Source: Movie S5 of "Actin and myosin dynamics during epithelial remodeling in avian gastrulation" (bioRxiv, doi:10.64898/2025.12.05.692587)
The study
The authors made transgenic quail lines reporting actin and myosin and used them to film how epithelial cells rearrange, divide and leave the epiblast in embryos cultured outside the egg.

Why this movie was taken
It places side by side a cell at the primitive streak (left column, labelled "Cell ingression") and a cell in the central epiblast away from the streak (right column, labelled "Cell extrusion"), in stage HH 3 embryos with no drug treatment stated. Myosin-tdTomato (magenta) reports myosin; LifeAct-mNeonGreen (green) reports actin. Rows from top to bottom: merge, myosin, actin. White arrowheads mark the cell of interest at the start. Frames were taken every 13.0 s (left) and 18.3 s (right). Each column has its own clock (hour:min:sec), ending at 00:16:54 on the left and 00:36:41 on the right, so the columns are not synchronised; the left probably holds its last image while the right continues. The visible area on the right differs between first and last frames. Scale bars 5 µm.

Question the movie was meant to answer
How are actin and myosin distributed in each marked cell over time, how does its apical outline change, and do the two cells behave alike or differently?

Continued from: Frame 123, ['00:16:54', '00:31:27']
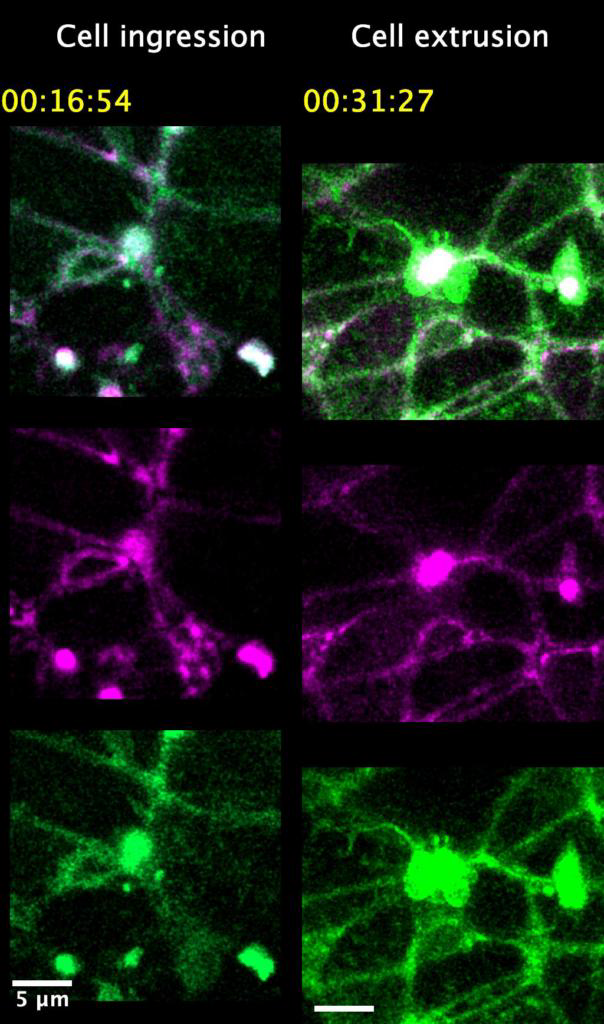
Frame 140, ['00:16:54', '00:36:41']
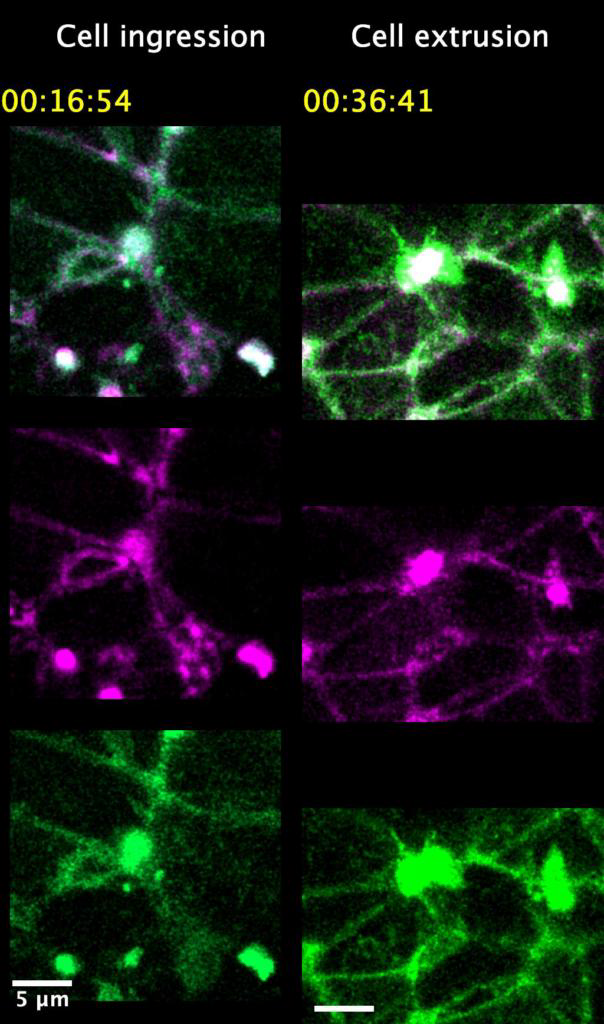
The extruding cell keeps a persistent actomyosin remnant to the end of the record, about 24 minutes after its rapid contraction began. The myosin plug stays bright and oval, roughly 3.5 by 2.5 µm, while the LifeAct flank lobe and the thin strand shorten gradually, perhaps by retraction or slow disassembly. Thin borders reappear between the plug and the lower neighbours from about 34 min, so the detachment inferred earlier was probably partial, or partly a focus effect. The small arched apex below narrows into a wedge with speckled myosin; whether it too is constricting is unclear. A nearby body with concentrated myosin and a LifeAct cone resembles the remnant and may be another one. In a companion recording from the same study, an apoptotic epiblast cell filled with GFP leaves a similar myosin plug among converging neighbours while its body breaks into rounded fragments, so this plug is probably the contracted apex of a dying cell.

The streak record remains ended. Overall, the two exits differ: the streak cell narrowed steadily and unevenly behind a one-sided myosin rim, whereas the epiblast cell contracted abruptly with actomyosin across its apex and kept a plug. Neither view shows the cell body actually leaving.

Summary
Epiblast cells are joined by junctions carrying actin and myosin II, and contraction of junctions or of the apical surface can close a cell's apex while neighbours seal together. At the streak, a small neighbour collapsed first, by 03:41. The marked apex shrank steadily and unevenly, from about 59 µm² at the start to 37 at 06:17, 20 at 08:40 and 10 at 10:24. From about 08:40 its myosin-lined edge peeled away from one neighbour's border and drew in as a one-sided rim. It was a small, unevenly lined ring by 11:55 and had closed by 14:44. An actin-rich, lobed band, probably blebbing membrane, briefly filled the space the rim had vacated.

In the central epiblast, the extruding cell stayed broad for about 12 min. LifeAct then rose across its apex, followed by medial myosin at about 13:34. Its length fell from roughly 14 to 8 µm between 12:20 and 14:48, and it became a myosin ball of about 3.5 µm by 20:58. Neighbouring junctions converged on it, and an actomyosin plug with actin-rich projections persisted to 36:41. Medial and junctional actomyosin probably pulled together, although crowding adds brightness.

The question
Partly answered: these two cells behave differently. The streak cell kept myosin at its tip, base and finally one long side, with weak LifeAct on its sides and a sparse centre, and closed without a pause through an uneven rim (06:17, 08:40, 10:24, 11:55 and 14:44). This fits mouse streak cells, which constrict through asynchronous shrinkage of apical junctions with anisotropic actomyosin (PMC10171865). The extruding cell, which the authors call apoptotic, filled its apex with both proteins, contracted abruptly and kept a plug (13:34, 14:48, 20:58 and 36:41).

One cell per condition cannot establish a general rule. The authors describe medio-apical flows in other ingressing streak cells, so a sparse centre here does not exclude medial contraction in ingression. Focus changes and saturated LifeAct limit intensity comparisons, and the streak record ends soon after closure. Actual departure, its direction, cell death and the force each pool generates remain unseen.

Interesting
1. The streak cell's neighbour collapsed within about two minutes and left an actomyosin ball, so plug-like closure may also occur at the streak. Its collapse may have pulled on the marked cell early, but from 08:40 the marked tip moved away from the remnant while closure continued, which argues against a lasting pull. The collapse and separation are clear; the influence is uncertain. Volumetric tracking and laser ablation of the shared junction could test it.

2. LifeAct rose across the extruding apex before medial myosin became obvious, and a neighbour exchange preceded rapid contraction. Actin assembly may prepare a scaffold for myosin, or LifeAct may simply be easier to detect. Confidence is moderate for the order, low for causation. Calibrated imaging with a RhoA sensor, and acute formin or ROCK inhibition, could separate these.

3. The plug and its actin lobe lasted many minutes, and similar bright bodies occur in both regions. In a companion recording, an apoptotic GFP-filled cell left such a plug as its body fragmented, so the extruded plug is probably a dying cell's contracted apex. The bodies at the streak could be that, or shed or retained remnants of ingressing cells. Persistence is clear, their identity is not. Mosaic membrane labelling, caspase and membrane-integrity reporters and z-stacks would identify them.

